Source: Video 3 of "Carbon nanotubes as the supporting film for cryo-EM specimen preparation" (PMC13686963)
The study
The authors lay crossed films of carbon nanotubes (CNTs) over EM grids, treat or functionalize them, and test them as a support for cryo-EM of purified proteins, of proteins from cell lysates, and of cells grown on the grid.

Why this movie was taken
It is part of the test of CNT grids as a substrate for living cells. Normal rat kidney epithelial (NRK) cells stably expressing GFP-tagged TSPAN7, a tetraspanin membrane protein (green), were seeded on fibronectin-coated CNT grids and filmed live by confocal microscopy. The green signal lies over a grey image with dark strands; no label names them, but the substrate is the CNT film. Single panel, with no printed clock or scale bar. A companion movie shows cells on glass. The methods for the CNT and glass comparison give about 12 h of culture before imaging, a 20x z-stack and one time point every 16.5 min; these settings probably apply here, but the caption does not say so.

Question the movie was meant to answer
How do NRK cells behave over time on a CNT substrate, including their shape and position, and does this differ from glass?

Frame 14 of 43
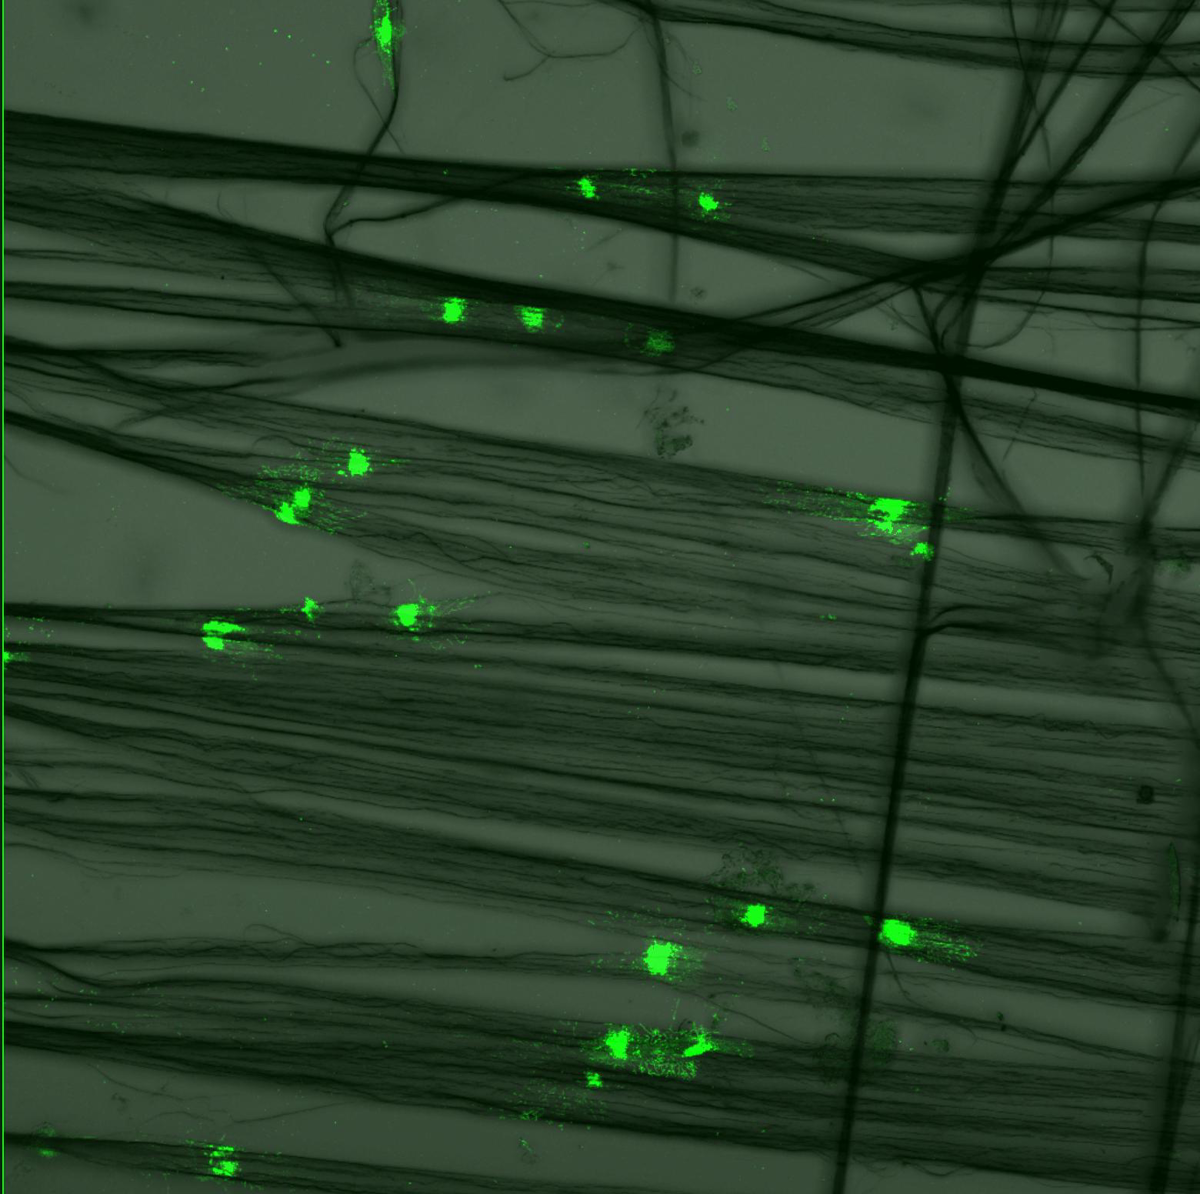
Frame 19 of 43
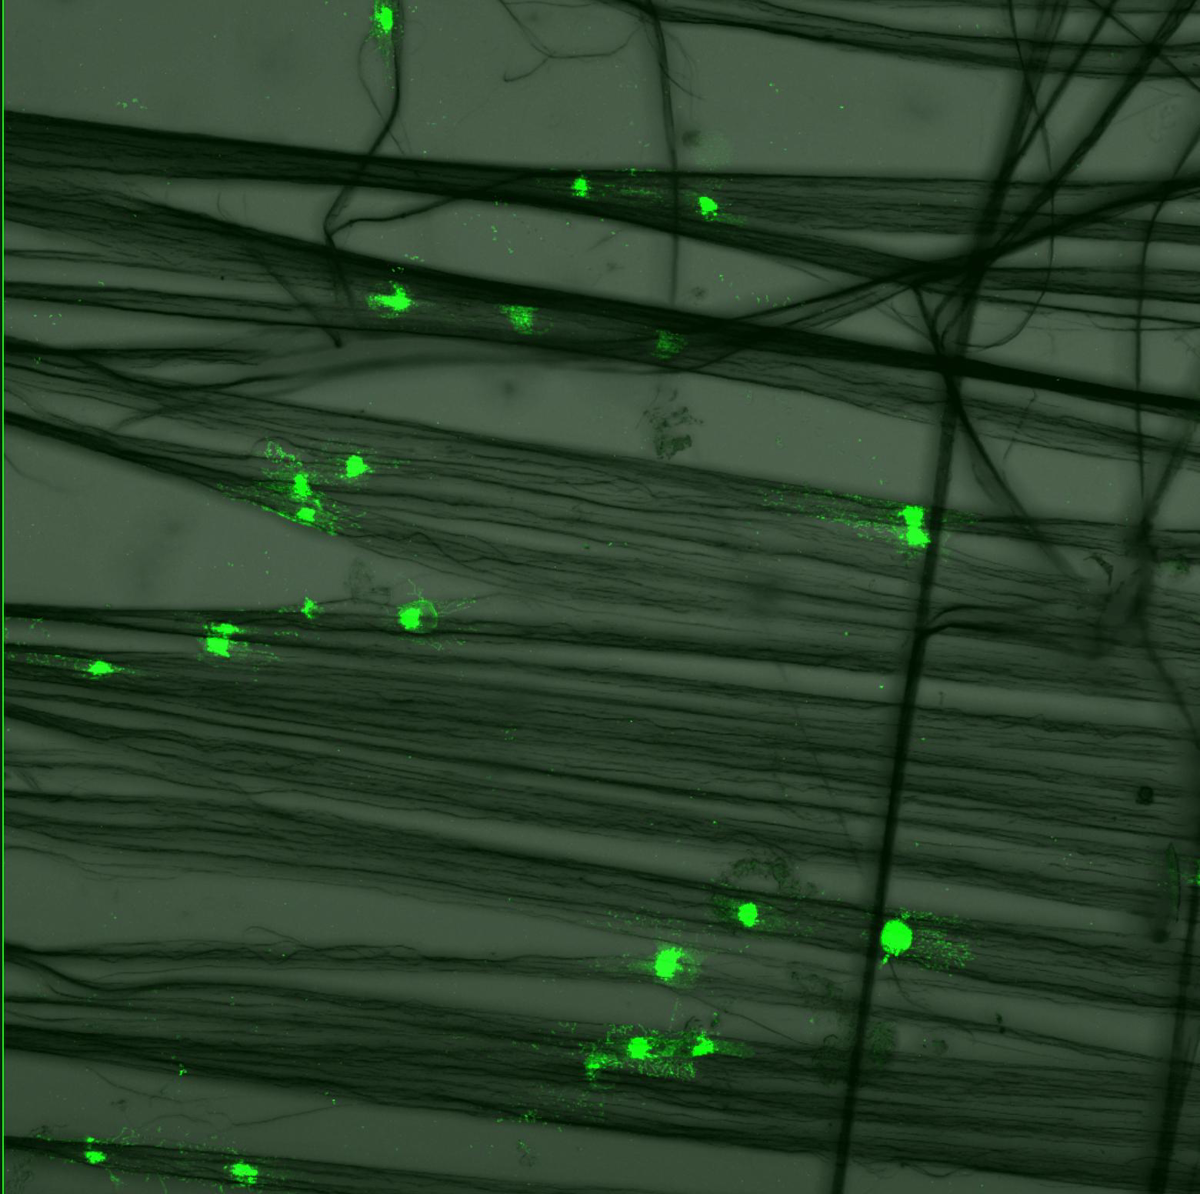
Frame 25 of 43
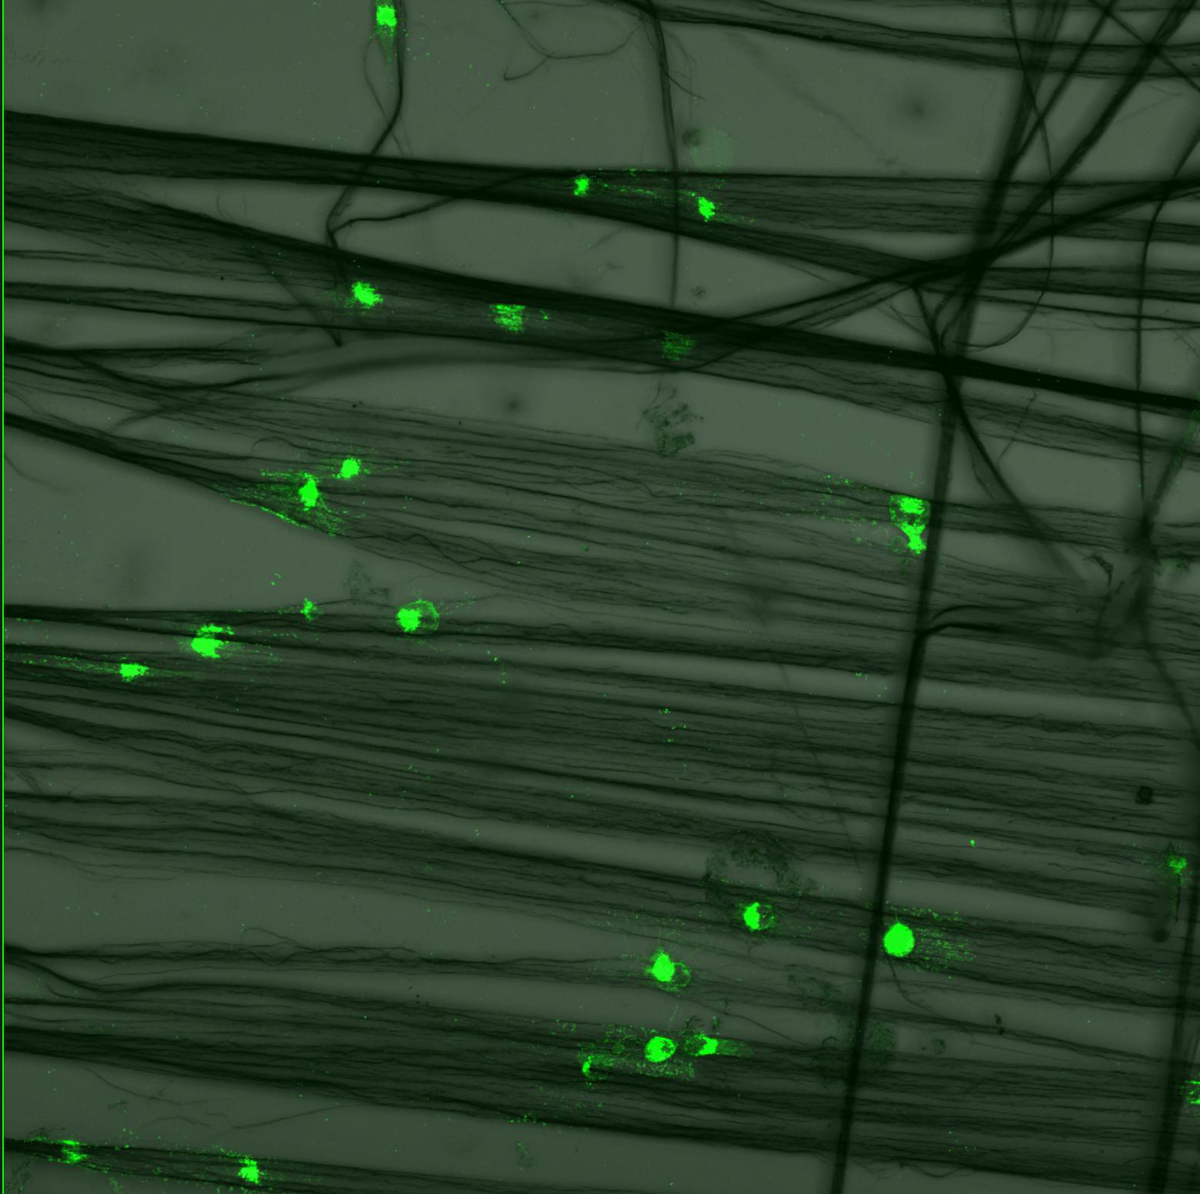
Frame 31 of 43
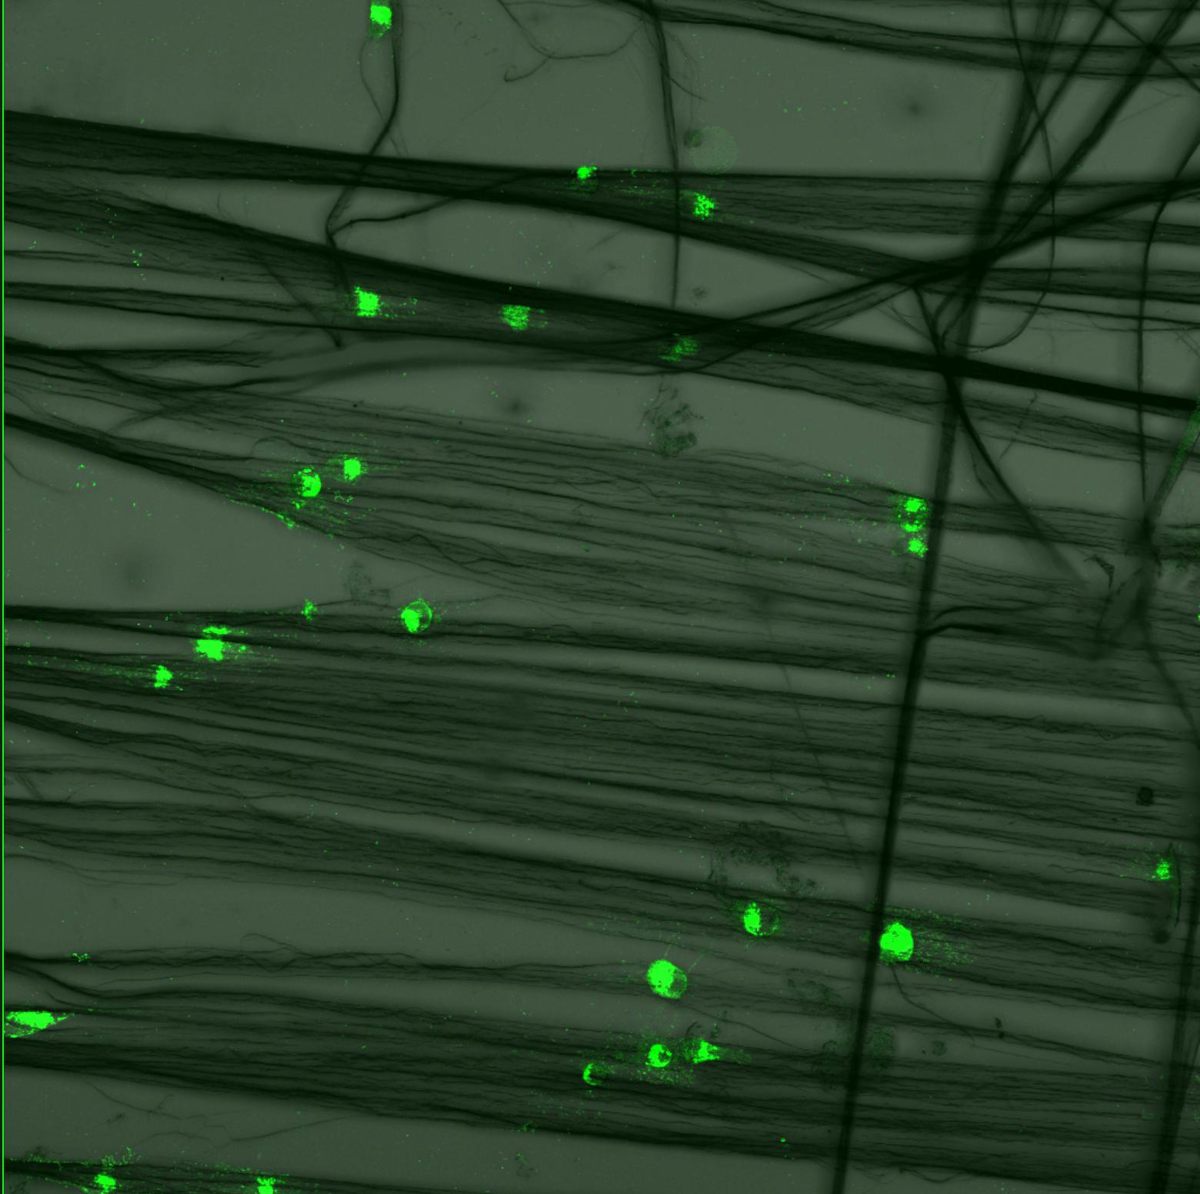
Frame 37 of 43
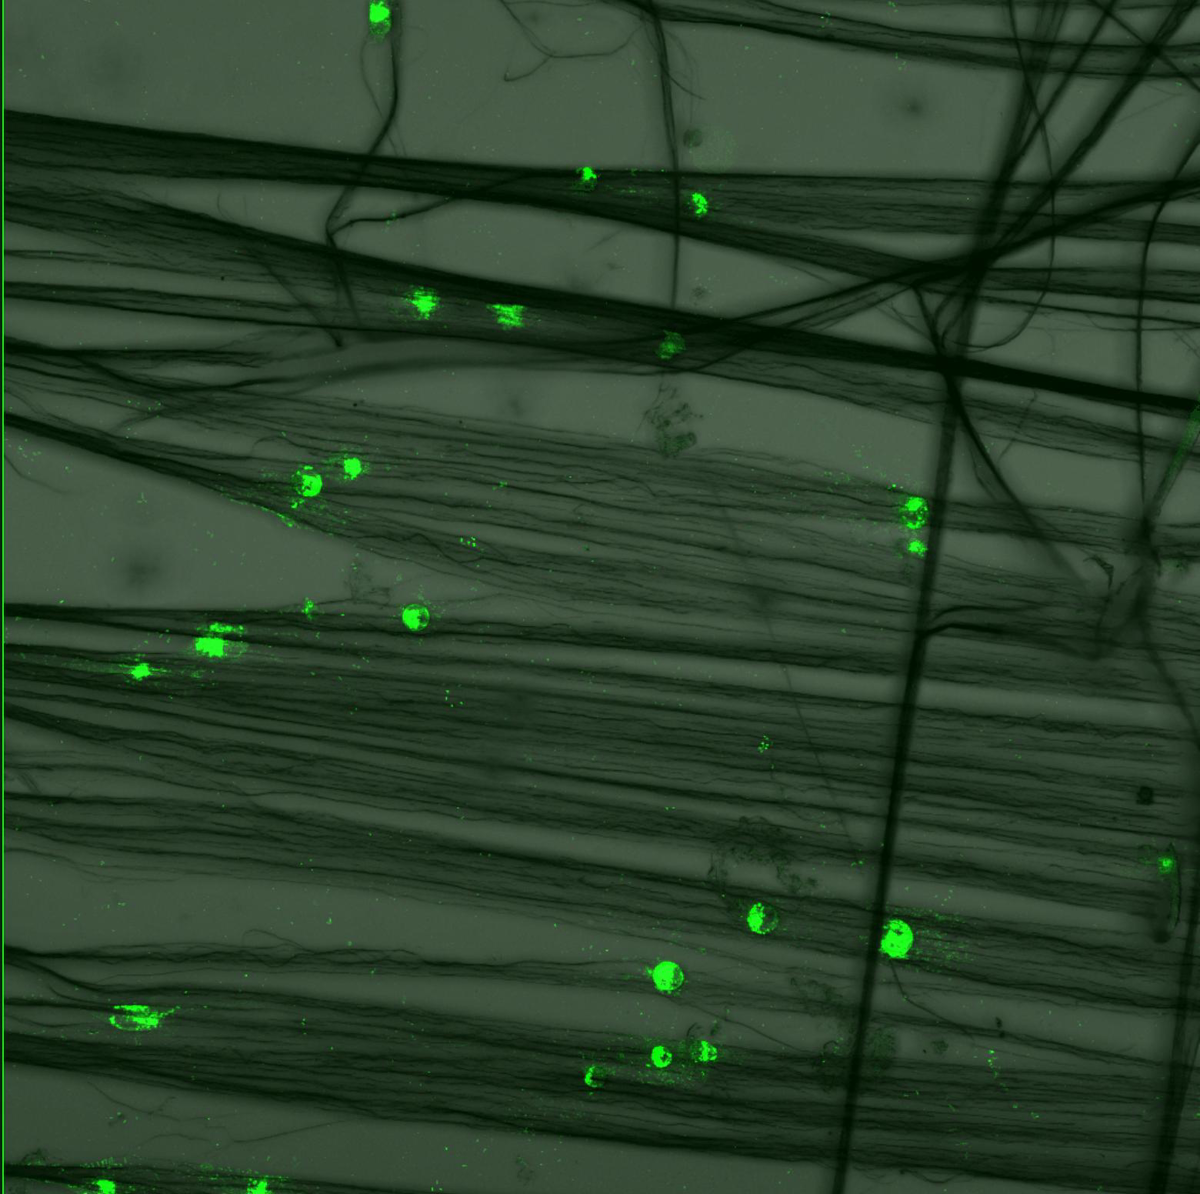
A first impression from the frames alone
Two products of a visible division seem to become one compact cell again. Frames: a sphere (frames 11-13) becomes two touching TSPAN7-positive bodies (14), which are distinct at 15-19. They close up at 20-21, are one mass by 25, and from 26-28 onward form a single round body with a dark compartment. It stays single to frame 43, while the neighbour remains separate. Three bright bodies therefore become two with no cell seen leaving. Established: cytokinesis can regress while the midbody still links daughters, giving a binucleate cell; tetraspanins take part in some cell fusions. Inference: late cytokinesis failure is the most interesting reading, perhaps because daughters that part across the strands, rather than along them, cannot pull far enough apart to finish abscission. Sisters stacked or overlapping in projection, or one daughter shrinking to the small bright remnant at the lower left, are serious alternatives.

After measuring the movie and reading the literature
One cell splits, then looks single again
On a carbon-nanotube film, 1 of 4 rounding cells that split in two in the movie came to look like a single round cell about two to three hours later, but without a DNA or membrane marker a true re-merger cannot be told from two halves lying together.

A dividing cell pinches in two, and the daughters crawl apart until the last bridge is cut. If it is not cut, the halves can flow back into one cell with two nuclei. The first reader suspected this in one rat kidney cell on the nanotube film.

The tests that would settle it cannot be run here: there is no DNA, midbody or membrane marker and no z-stack, and the pinching itself falls between two images. What is seen is clear, in 1 of 4 splitting cells. A sphere (frames 11-13) gives two bright bodies (15-20), which join from frame 21 and form one round body from 28 to the end. Copied frames do not explain it. The paper's Supplementary Figure 14b, taken from this field, dates a frame at about 16 min, so the bodies stay apart for 1.5-2 h.

One daughter was probably not lost: green signal does not halve at the join, and the remnant beside the cell holds about 7% of the body's signal. The final outline is 0.53-0.74 of the mother's, depending on threshold, against 0.35-0.55 for the daughters of the one usable control pair. This argues against a single daughter, but overlapping sisters would fit too, and the body is only 1.1-1.3 times the size of two undivided neighbours.

Two other places in the movie cut both ways. At the right, two unrelated cells look joined for several frames and become two again on rounding. So joining proves little, yet the test cell rounds up and does not resolve. At the left, what looks like one spread cell carries two bright pools across a strand, so two pools need not be two cells. The dark compartment noted by the first reader also appears in undivided cells.

The test halves part at 58-81 degrees to the strands and never exceed 30 px. The other three pairs start at up to 38 degrees where measured, settle within 5 degrees, reach at least 74 px, and stay two. One against three cannot establish a role for direction, and late stress is a confounder. The glass movie has no division to compare.

The paper shows only a successful division. Late re-merger on soft fibronectin gels (PMC4571092) and nanotube-blocked furrows (PMC4910772) are published. I put failed division of any kind at about 55% and stacked sisters at about 30%: a candidate example of a known event, with its cause untested.

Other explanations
1. Two complete sisters stacked or overlapping in a flat view: about 30%. For: area (0.53-0.74 of mother) also fits partial overlap; two unrelated cells at the right look joined for several frames; cells round up and shrink late. Against: round single outline f28-43; the right-hand pair and the bottom sisters resolve as two.
2. Sister engulfed by sister (entosis): about 5%. For: crescent-like bright part; mitosis-linked entosis exists (PMC5505699, abstract only). Against: same crescent in undivided cells; no inner sphere.
3. One daughter lost, dead or collapsed: about 7%. For: remnant at lower left from f26, and a brief 12% signal dip at f25. Against: the dip recovers at f26; the remnant holds about 7% of the body's signal.
4. Fusion after complete separation, tetraspanin-assisted: about 3%; no evidence.
Light or culture stress is a possible cause of failure rather than a rival: cells round, shrink and fade late in the movie, and light-induced mitotic defects are known (PMC10620154, abstract only).
Splice, drift or focus artefact: rejected (strands and neighbour stay put).

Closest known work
Nearest, opened at passages: PMC4571092. Dermal fibroblasts on soft fibronectin gels form midbodies, stay linked, then the presumptive daughters fuse; about 23% fail. Same: fibronectin, late re-merger. Differs: soft gel, fibroblasts, nuclei stained, many cells.
PMC4910772, opened at passages: dispersed long nanotubes (about 20 um) in the contractile ring give binucleate cells. Same: nanotubes and live imaging. Differs: loose tubes, chromosomes marked; no trapped strand can be shown here.
PMC5823655, opened at passages: tension can finish abscission; regression was the minority outcome, which speaks against an automatic link between poor traction and regression.
Abstract only: PMC9730121 (abscission mechanics), PMC5505699 (entosis).
Left as new: one candidate on an aligned nanotube film, with halves parting across the strands. Four searches found no paper on that link, which is a limited search.

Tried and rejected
Copy-frame check: does not create the event. Transmitted-light zoom for a boundary: unreadable compression noise. Nuclei as dark holes: not specific. Area test: separates the body from a single control daughter, but not a merged cell from overlapping sisters. Crops in a check, 'lowright' in a check and both crop sets in a check missed their cells; the last were redone in a check. Glass as a control: no division, and its close pair remains two. Figure scale bar: not used, as it implies a sphere of about 50 um.

